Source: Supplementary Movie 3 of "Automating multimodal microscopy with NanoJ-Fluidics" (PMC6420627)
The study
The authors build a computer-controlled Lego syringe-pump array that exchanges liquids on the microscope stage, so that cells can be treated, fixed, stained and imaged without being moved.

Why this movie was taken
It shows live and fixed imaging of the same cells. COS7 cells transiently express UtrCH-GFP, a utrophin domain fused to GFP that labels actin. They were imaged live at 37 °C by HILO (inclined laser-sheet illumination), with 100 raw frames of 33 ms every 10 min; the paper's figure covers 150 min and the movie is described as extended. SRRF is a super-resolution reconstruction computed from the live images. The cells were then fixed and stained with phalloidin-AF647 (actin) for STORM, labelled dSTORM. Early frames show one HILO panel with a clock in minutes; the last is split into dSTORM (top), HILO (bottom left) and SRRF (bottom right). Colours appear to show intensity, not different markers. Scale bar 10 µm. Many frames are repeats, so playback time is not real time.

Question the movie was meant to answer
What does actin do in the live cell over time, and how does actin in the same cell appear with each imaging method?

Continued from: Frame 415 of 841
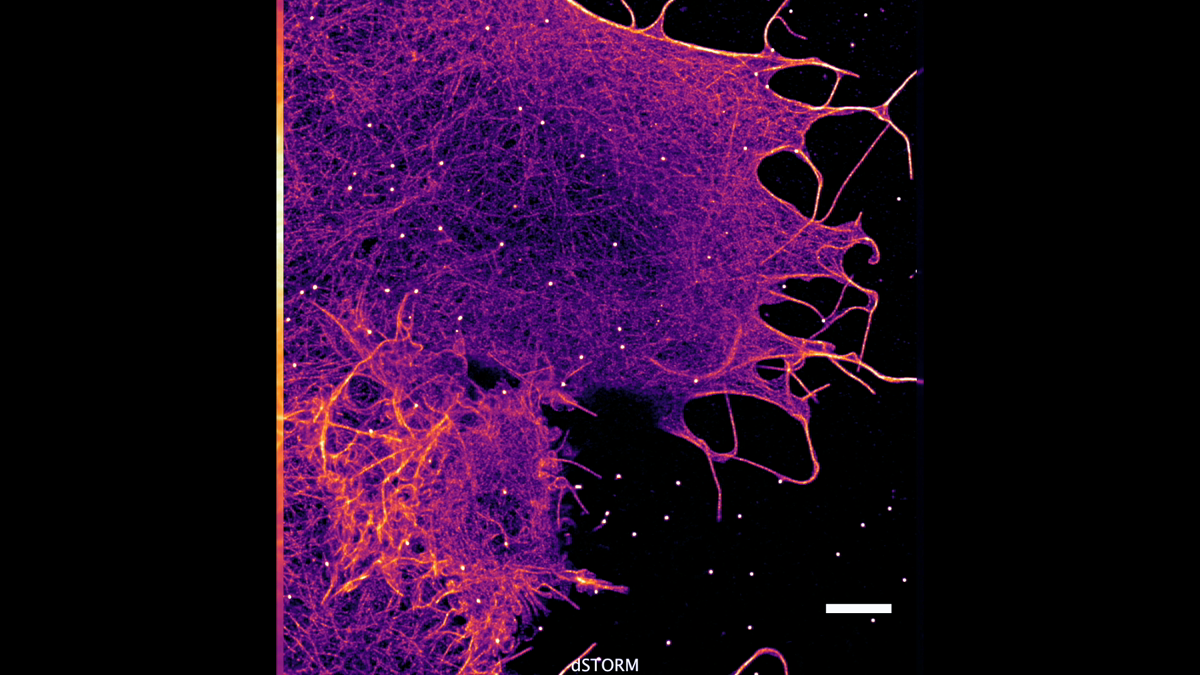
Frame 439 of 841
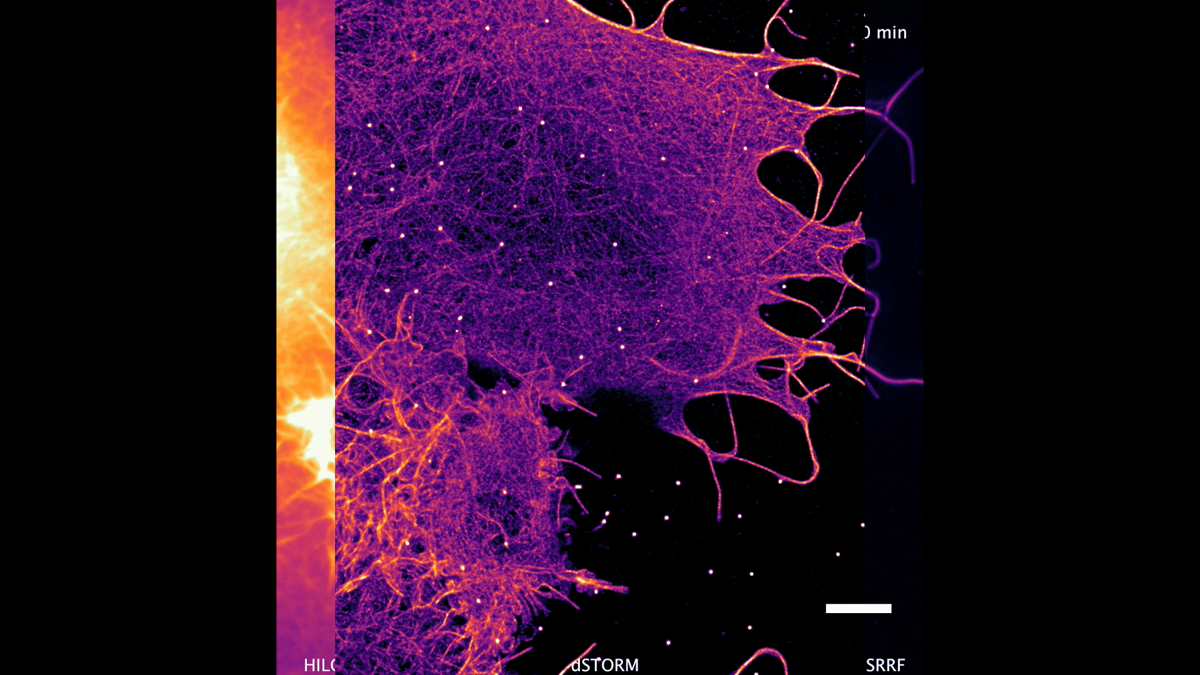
The fixed cell does not change here; the live 150 min views are being restored on either side of phalloidin dSTORM, which helps show what persisted into fixation. Where HILO returns over the inner sheet, UtrCH signal is intense and smooth, yet dSTORM showed only a loose cortex of crossing filaments there. This again favours cell thickness and free probe, perhaps toward a thicker cell body, over dense cortical actin.

The paired bundles HILO shows leading toward the scaffold line up with its tapered dSTORM bundles, so the fork probably survived until fixation as a real link, perhaps under tension. The saturated mass below covers the curved trunk and neighbouring bundles, showing how blur merges a branched network into one focus.

Outside the sheet, SRRF and dSTORM agree on the branched process, the hook and the thick outer strand, so these were firmly held. The bare-glass dots have at most very faint counterparts in the live views, as fiducials would, so they are unlikely to be cellular actin.

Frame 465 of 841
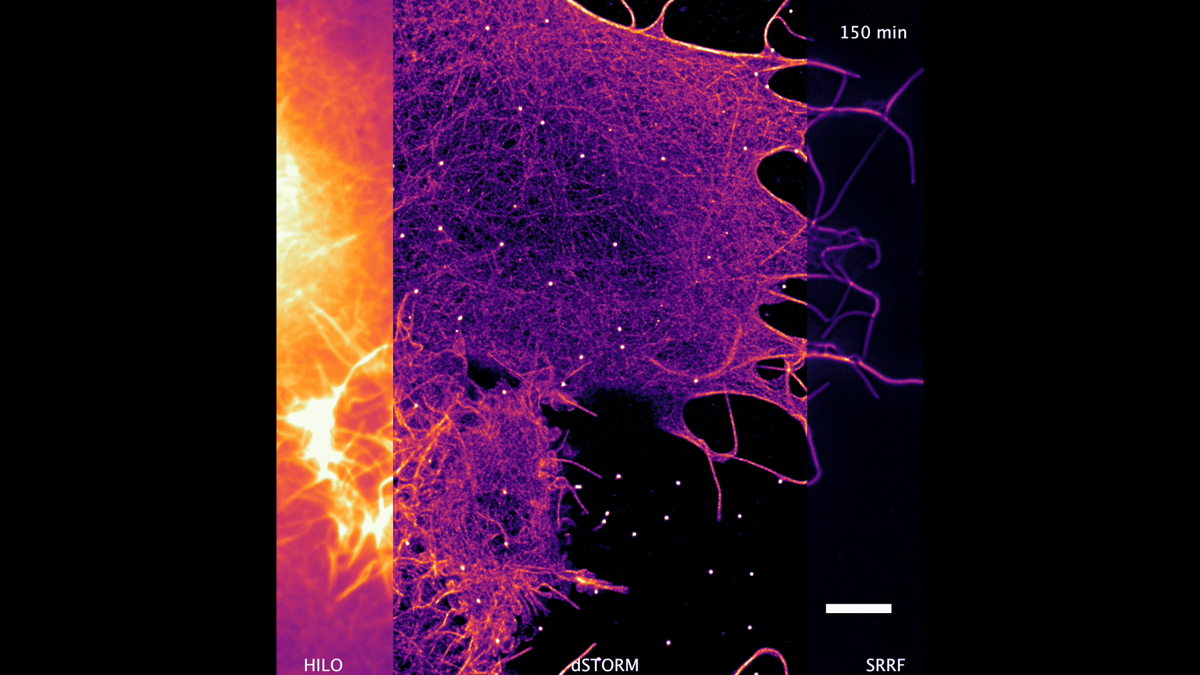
The fixed cell does not change here, but wider live 150 min views show more of what survived into fixation. The fork's two straight bundles, seen again in HILO, run to or very near the scaffold's upper arm, and that arm follows the bundle phalloidin marks there. They probably join this arm rather than the central mass, which would let the scaffold transmit pull to the inner sheet. Below, tapered bundles fan from the second bright focus along courses similar to those in dSTORM, so this branch was also largely retained.

Beside the fork, dSTORM showed small F-actin-poor openings where UtrCH is bright and smooth, again pointing to cell thickness or unbound probe.

Outside the sheet, SRRF reproduces the loops and crossing struts phalloidin showed, including the long diagonal process. This delicate web evidently held its shape until fixation, consistent with anchorage at several points.

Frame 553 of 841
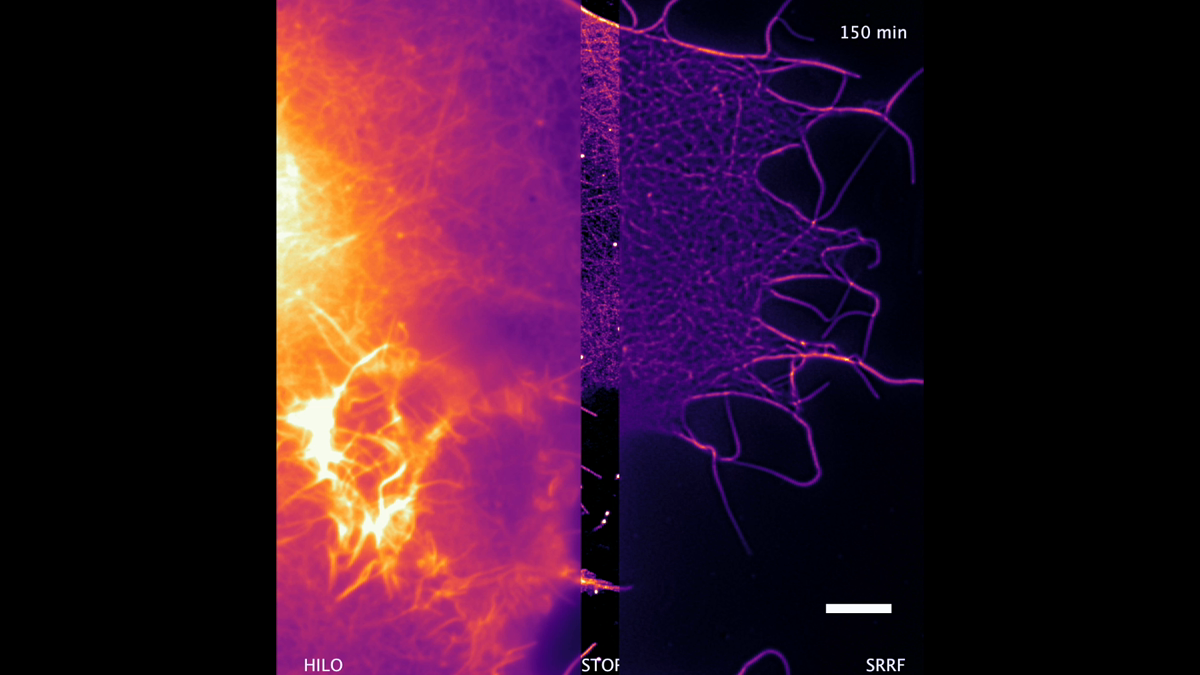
The fixed cell does not change here; the widening 150 min live views test which actin structures lasted until fixation. In the outer sheet, SRRF recovers a fine, nearly straight bundle along the same course phalloidin marked, and the process crossing the outer gap again continues into the cortex. These were probably real bundles held under tension, so SRRF's mesh is not all reconstruction texture.

The curved bundle that phalloidin showed inside the margin has no clear SRRF counterpart. It may have assembled after the last live image, or UtrCH and SRRF may have missed it. It lies several micrometres from where the live curved bundle faded and bends the other way, so it is unlikely to be that bundle persisting.

Near the bay, HILO keeps UtrCH signal where phalloidin showed an F-actin-poor gap between sheet and scaffold, consistent with unbound probe and blur, or a late opening. The tapered stub by the bay appears in all three methods, which suggests firm anchorage.

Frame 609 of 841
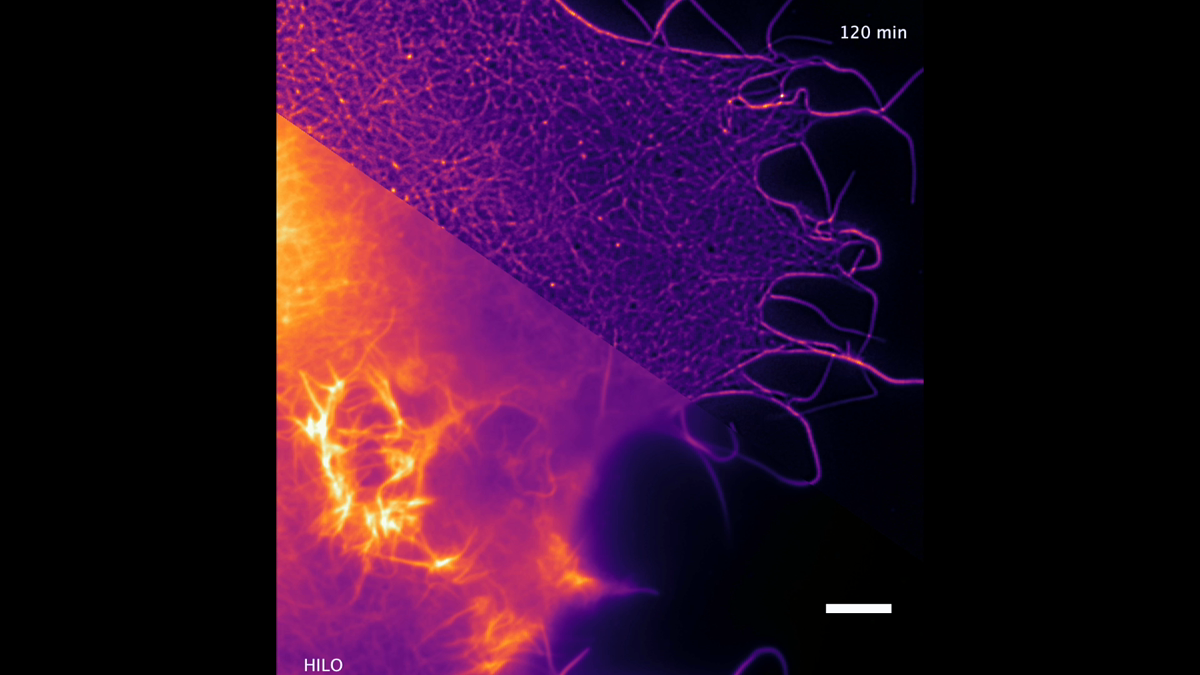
The clock runs backward here, from the last live state at 150 min to 120 min, so the apparent loosening of the scaffold is not disassembly. Read forward, the cell turns an open cage of bundles into a denser mass, while a satellite focus below it, still bright at 140 min, fades by 150. Its actin may have been drawn in or taken apart; the movie cannot say which.

Toward the bay, fine curved bundles present at 120 min are rearranged by 130 and largely replaced by short, curled pieces at 150. The straight bundle entering the sheet fades over the same period, again consistent with lost tension or severing.

At the outer margin, a process still short and free-ended at 130 min spans its gap by 150, favouring late growth or reattachment.

UtrCH signal in the inner sheet rises between 120 and 150 min. Fixed uneven illumination could shape the gradient I described, but not this rise, leaving thickening, more local probe, added F-actin, or a drift in focus or illumination angle.

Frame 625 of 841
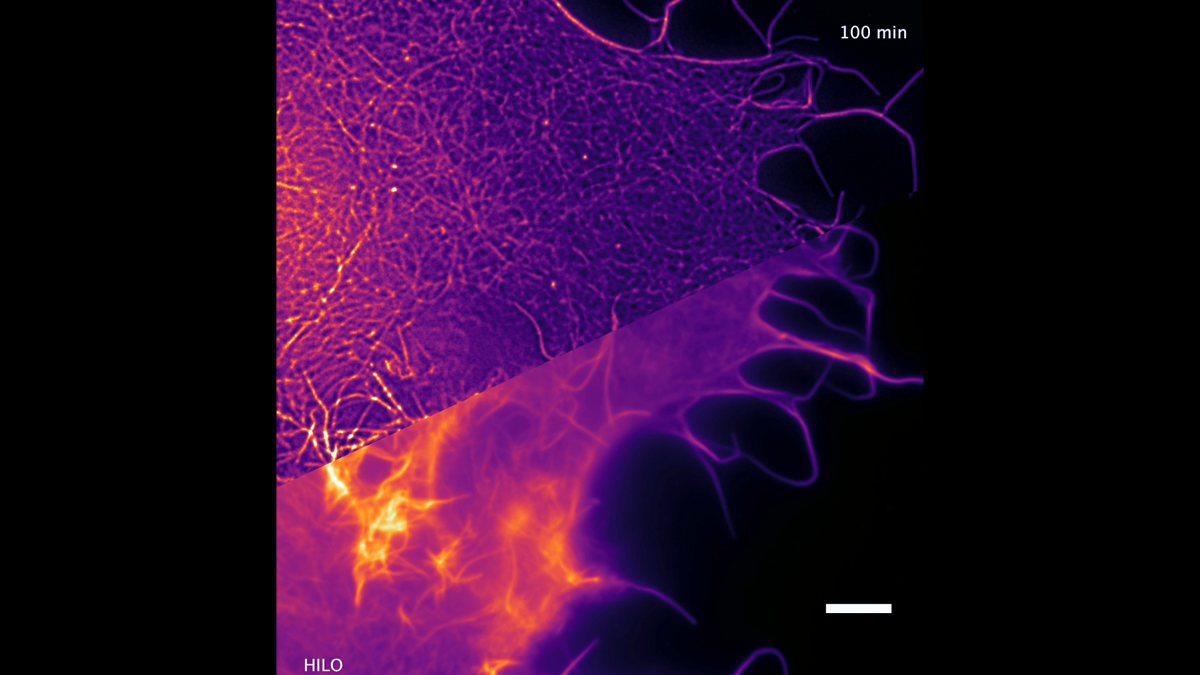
The clock keeps running backward, to 100 min, so read forward, the cell dismantles bundles near the bay while adding thin bundles above its scaffold. At 100 min SRRF resolves straight, beaded bundles crossing in the scaffold's upper part, and a separate long oblique bundle higher in the inner sheet. By 110 min the oblique bundle is no longer distinct, and thin crossed bundles stand above the cage; one still reaches from it toward the sheet at 120. They slant differently from the two-armed fork seen at 140 min, which is not present yet. New bundling or capture of existing filaments could build them.

Toward the bay, a curved bundle visible in SRRF at 100 min is gone by 110, and the diffuse UtrCH patch fades, leaving a dimmer region by 120. This favours local disassembly, though actin could also have moved out of focus.

The process beside the bay loses only about 1 µm between 100 and 110 min, then about 5 µm by 120, suggesting abrupt retraction or tip detachment rather than steady shrinkage.

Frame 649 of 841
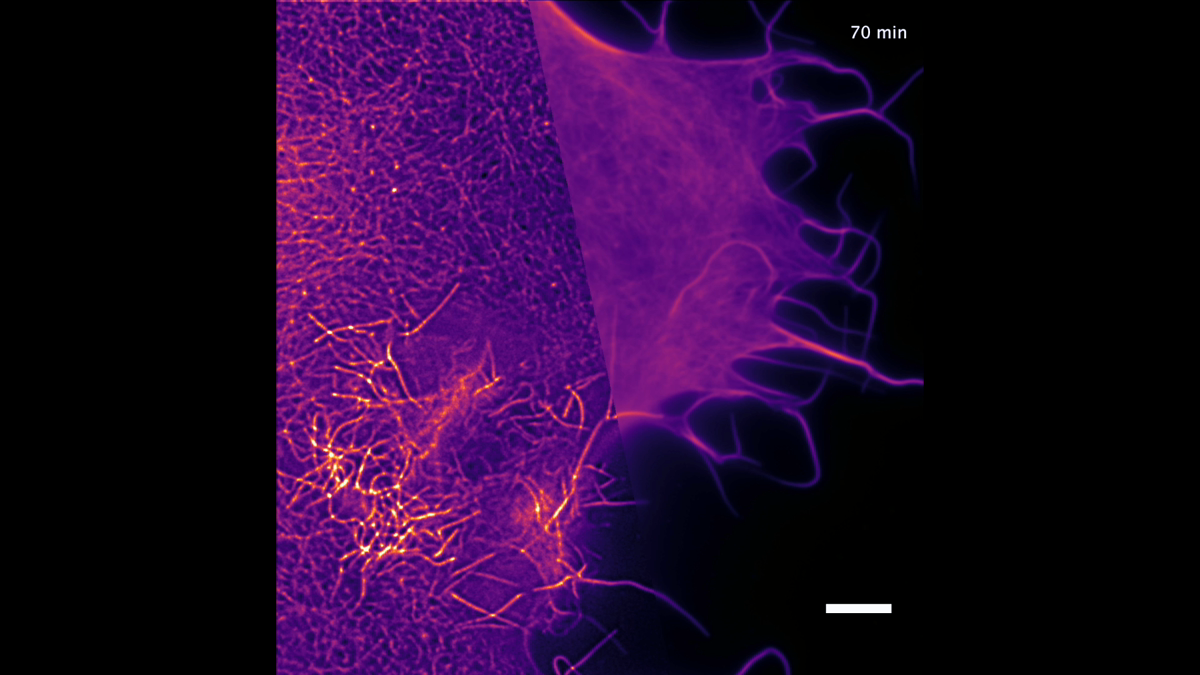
The clock still runs backward, to 70 min. Read forward, the cell builds its scaffold from a loose web of thin F-actin bundles. At 70 min SRRF shows many crossing strands in two broad clusters. They draw into separate nodes by 80 min, border a ring-like opening by 90, and include longer, straighter bundles above by 100. Myosin pulling with crosslinking could do this, as could new assembly and bundling; in HeLa cells, actin stars and asters depend mainly on Arp2/3 rather than myosin [PMC5316839]. My "compact" foci at 80 min were therefore open clusters merged by HILO blur.

The satellite focus first appears between 70 and 80 min as a few bundles joined at a node, close to where straight bundles crossed at 70. The long oblique bundle in the inner sheet is not distinct at 90 min, so it was visible for less than 20 minutes.

Beside the bay, the long bundle running down from the sheet is broken up or rerouted by 80 min, an early step in dismantling this edge's support.

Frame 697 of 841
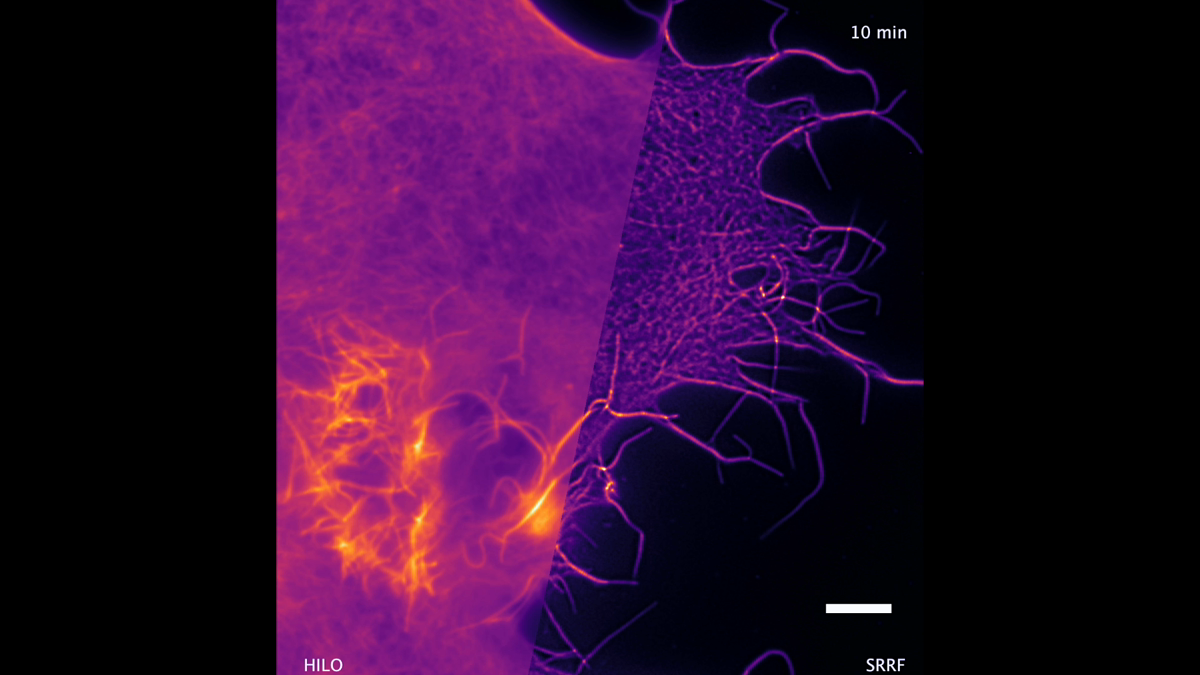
The clock runs back to 10 min. Read forward, the cell first reshuffles its tangle of F-actin bundles, then frays the cable beside the bay. The foci seen at 10, 20 and 30 min differ in place and shape, so they turn over within about 10 minutes; from 50 min, however, one focus on the tangle's inner flank stays put, the first lasting part of the scaffold. A straight cross-bundle, clear by 30 min, outlasts the early foci, bending by 60 and only partly recognisable at 70. SRRF shows that the "compact cluster" I described at 50 min was an open knot of short bundles, largely undone by 70.

Near the bay, closely parallel bundles form the cable at 20–40 min, then splay and shorten by 60–70. Loss of crosslinks or tension would explain this, though severing could contribute. Arching bundles linking tangle and cable at 10 min also weaken.

At the opposite margin, a small F-actin ring already lies within the sheet at 10 min. The arch becomes larger and reaches inward between 40 and 70 min, so it probably grew or was drawn inward rather than simply being left behind.

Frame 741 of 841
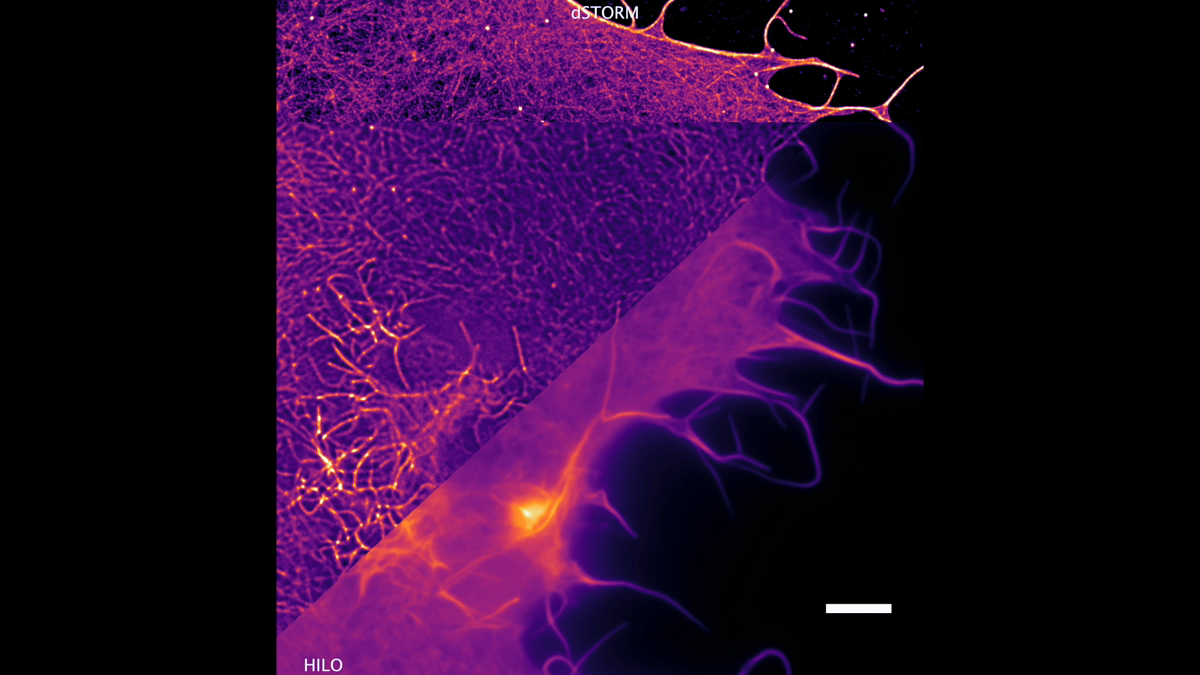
The live replay runs forward again from 10 min while fixed dSTORM slides over the distal sheet and hides the clock; the live state has now reached 60 min. The cell turns over most tangle foci within one or two time points while rebuilding its margin; only the flank focus present from 50 min holds. Beyond the bay, two processes that were free-ended at 10 min come together as a closed outer loop, which has formed by about 40 min. Tip growth or lateral fusion could do this. Beside the bay, two processes that met at 10 min have separated.

Arches bordering the F-actin-poor pocket fade, and by 60 min the cable has divided into a rounded focus and a bundle lining the edge, probably because tension or crosslinking was redistributed. SRRF shows part of the tangle as fine, granular texture rather than distinct bundles, perhaps actin too dense or out of focus to resolve.

The distal margin creeps outward over these 50 minutes by about 2 µm, and the fixed edge lies roughly 6 µm beyond its 10-min position, so slow net protrusion began early and continued before fixation.

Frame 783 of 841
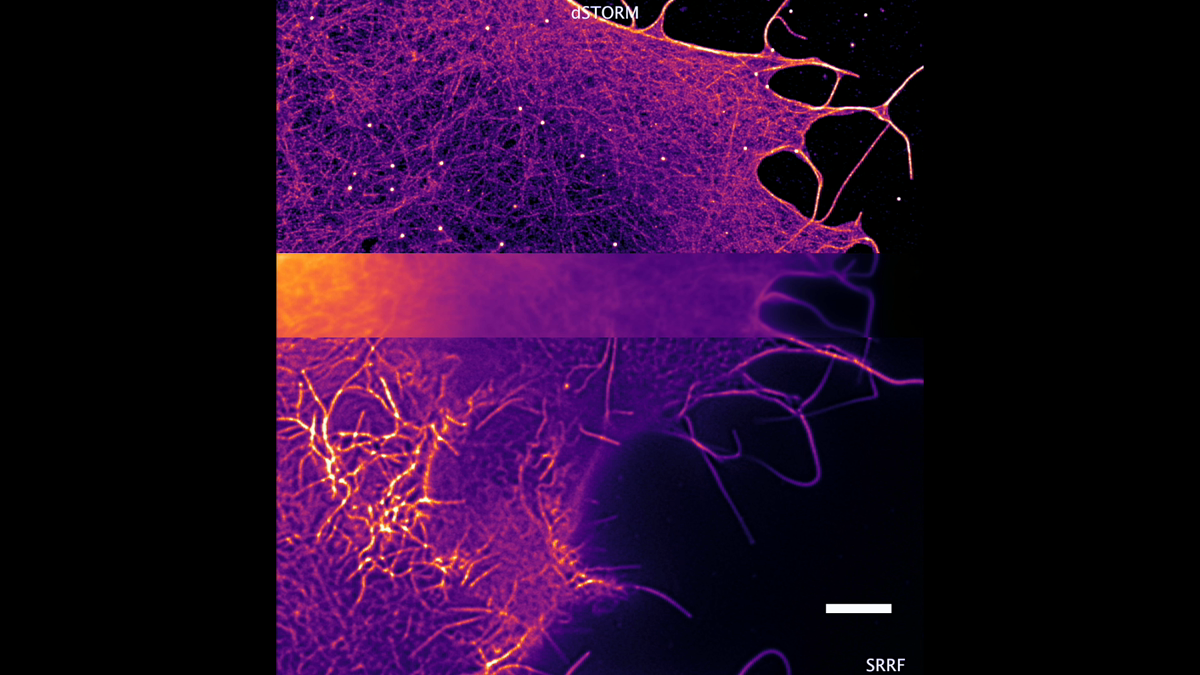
The cell turns a diffuse zone of its tangle into discrete bundles. The clock is hidden, but the live state now resembles about 110 min. The granular SRRF band I described narrows step by step, and a faint strip along its flank sharpens into a straight, beaded bundle. This fits a disordered mesh being crosslinked and aligned, perhaps by myosin pull, though actin moving into focus would look similar. Meanwhile, clusters beside it merge into a thicker trunk with long arching branches. A lone bundle above them shortens, curls into a hook and vanishes, probably severed or depolymerised because it was not tied in.

Beside the bay, the bright focus is first a granular patch with few bundles, then fades away. Crossing bundles appear briefly where the cable met the margin, then break into short pieces, leaving a smooth border with small spikes. Actin here is therefore rearranged before it is lost, rather than simply fading.

